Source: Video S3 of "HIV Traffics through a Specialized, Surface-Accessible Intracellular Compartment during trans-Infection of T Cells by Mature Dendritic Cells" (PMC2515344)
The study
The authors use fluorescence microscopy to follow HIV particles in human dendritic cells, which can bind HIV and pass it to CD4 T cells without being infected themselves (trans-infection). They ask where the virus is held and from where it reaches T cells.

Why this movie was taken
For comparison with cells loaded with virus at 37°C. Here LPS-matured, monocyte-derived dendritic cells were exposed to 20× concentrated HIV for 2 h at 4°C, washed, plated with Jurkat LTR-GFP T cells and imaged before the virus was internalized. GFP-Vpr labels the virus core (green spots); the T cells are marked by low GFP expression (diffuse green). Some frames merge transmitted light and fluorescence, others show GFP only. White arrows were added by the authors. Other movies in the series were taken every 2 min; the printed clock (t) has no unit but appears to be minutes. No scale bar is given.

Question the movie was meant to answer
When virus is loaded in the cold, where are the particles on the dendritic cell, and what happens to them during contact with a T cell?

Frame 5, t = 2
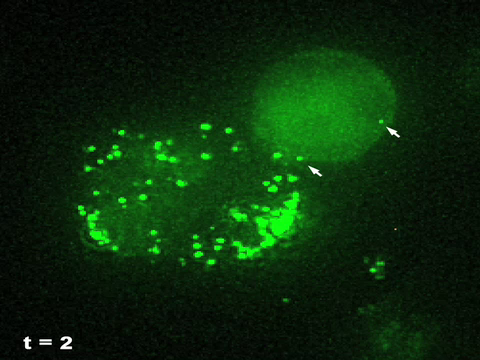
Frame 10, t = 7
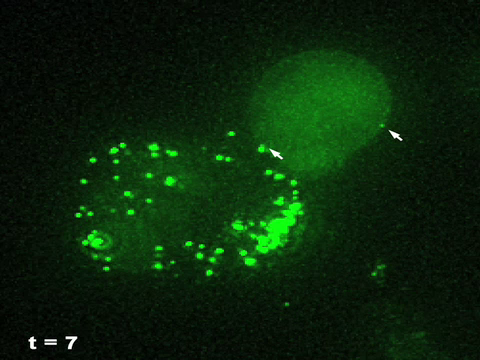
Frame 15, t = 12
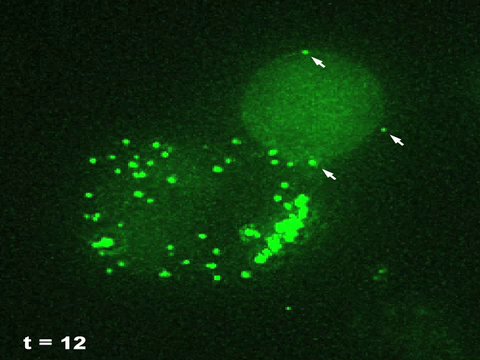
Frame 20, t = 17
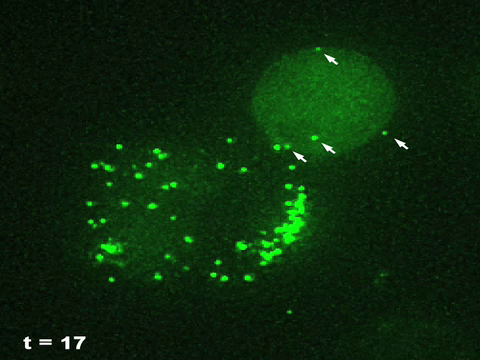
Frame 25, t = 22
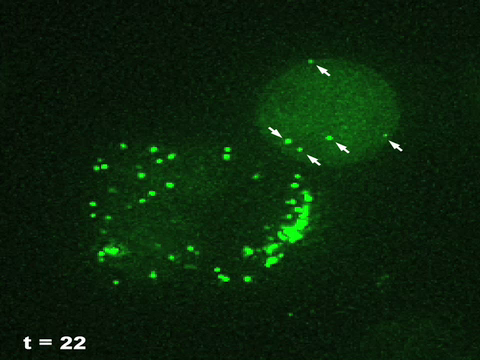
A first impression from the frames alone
The far-side 'T-cell' virion moves with the background, not with the T cell, so it may be stuck to the coverslip. Seen: from t = 2 to 23 this GFP-Vpr particle drifts only slightly and steadily. Judged by eye, a cell-free punctum drifts by nearly the same amount in the same direction, as slow stage drift would produce. Over the same time the T-cell edge moves past the particle: at t = 3-4 it lies well inside the outline, at t = 9-13 on the edge, and at t = 14-17 and later inside again. Inference: the particle could be a virion on glass under or beside the T cell, intermittently dimmed by focus or by the cell above it. If so, one of the five marked particles is not a transfer. The notes' argument that the T cell did not rotate at t = 8-12, because this particle held still, would also fail. A virion pinned between the T cell and the glass remains possible. My notes took its steadiness as evidence of T-cell attachment; this reading is the opposite.

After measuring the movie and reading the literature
One arrowed "transferred" HIV particle never moved
In one movie, 1 of the 5 HIV particles marked by the authors as handed to the T cell keeps a constant position relative to debris outside the cells while the T cell slides past it, so it is probably stuck to the dish and not a transfer filmed here.

In Video S3 dendritic cells loaded with virus in the cold meet a T cell, and arrows mark particles the authors regard as transmitted. Five arrows are present together late in the fluorescence frames. This report concerns one of them, on the T cell's far side. Its height above the glass could not be tested.

The particle moves with the dish. Over frames 5-26 it shifts 3.8 px right and 14.2 px down; a lone cell-free punctum shifts 4.6 and 14.3, and the vector between them is constant to 0.3 px. A test that needs no linking agrees: of 143 peaks in frame 5, only this particle, that punctum and a cell-free doublet keep dish-fixed positions; all others score 0.27 or less, and with reversed or no drift nothing exceeds 0.23. Three other arrowed particles, hand-seeded, wander by several to tens of pixels.

The T cell meanwhile moves. Relative to the punctum its centroid ranges over 18 by 27 px, while the particle responds with slopes of -0.003 and 0.012. The second is slightly above zero but far below the 1 expected of a passenger. Whether the particle is ever truly outside the cell depends on threshold.

It is clear at the same place in merged frame 3, before the first arrow, and probably at t = 0, where a weak spot lies within 1 px of the predicted position.

Two results do not help this reading. Its brightness covaries with the punctum, but the two cell-free references do not covary with each other, so this says nothing about depth. And it is not detected in frames 32-34, when the punctum is visible; fading, the cell above and compression could explain this, or it may have been removed.

What is seen is a particle fixed relative to cell-free objects. That it is a virion adsorbed to the coverslip is inferred, at about 0.82. Pinning under the T cell, or attachment to membrane anchored to the dish, is the main rival. In any case its steadiness is no evidence about T-cell rotation.

In Video S2 the arrowed particle travels some 95 px while a cell-free dot stays put for the frames in which it is visible. None of three other movies repeats the finding, and none is cold-loaded.

The paper says "at least 4" transmissions; four arrows remain, untested here. Glass-bound virus under cells is well known (PMC2762461), and the source mentions coverslip-bound virus. What is left is a correction to one arrow in one movie, with modest consequence.

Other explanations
1. Virion pinned between T cell and glass, or on T-cell membrane anchored to the dish (foot, retraction fibre): about 0.10. For: near the rim throughout, inside the 30% contour always. Against: body slides 18-27 px with F response 0.00-0.01. Not separable from adsorption without z.
2. Virion carried on or in the T-cell body (the authors' arrow; the first reader's earlier notes): about 0.03. Against: slope near 0 where 1 is expected; chance match to drift at 0.3 px is implausible given 0 of 140 other peaks above 0.27 persistence.
3. Transferred before t = 0, then deposited on the dish: about 0.03. Untested; still not a transfer in this movie.
4. Optical dirt or hot pixel: below 0.01; it drifts 14 px with the sample.
5. Non-viral debris on the dish: cannot be separated; F would still not be a transfer.

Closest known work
Nearest: PMC2762461 (opened at matching passages): labelled HIV pseudotypes deliberately bound to glass with cells settled on top, imaged as single particles. Same geometry; differs in being intentional, with no dendritic cell and no misread transfer.
PMC2515344 (source, opened): knows coverslip-bound GFP-HIV as a staining control; arrows F as transmitted.
PMC4373872 (opened at matching passages): labelled virions on poly-L-lysine glass after 2 h at 4°C as unbound-virion control; no transfer.
PMC2430767 (opened at matching passages): review of surface-bound virus as trans-infection source; no glass issue in passages read.
PMC5977243 (opened at matching passages): single-virus imaging review, viruses coated on coverslips.
PMC3623718 (opened): search words gave no match.
Six searches found no re-analysis of Video S3.
Left as new: only that one named arrow in S3 marks a dish-fixed particle.

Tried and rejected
- Common focal depth from F-P brightness covariation: withdrawn, since cell-free P and D do not covary either.
- Dimming by T-cell overlap: r = -0.18, P = 0.41; not supported.
- "Outside the cell" as decisive: threshold-dependent.
- Automatic tracking of N, J, K jumped; replaced by hand seeds.
- Late-frame stack at F: invalid because of the mask; only the single-frame values of a check are used.
- S1 as reference: no persistent cell-free green dot.

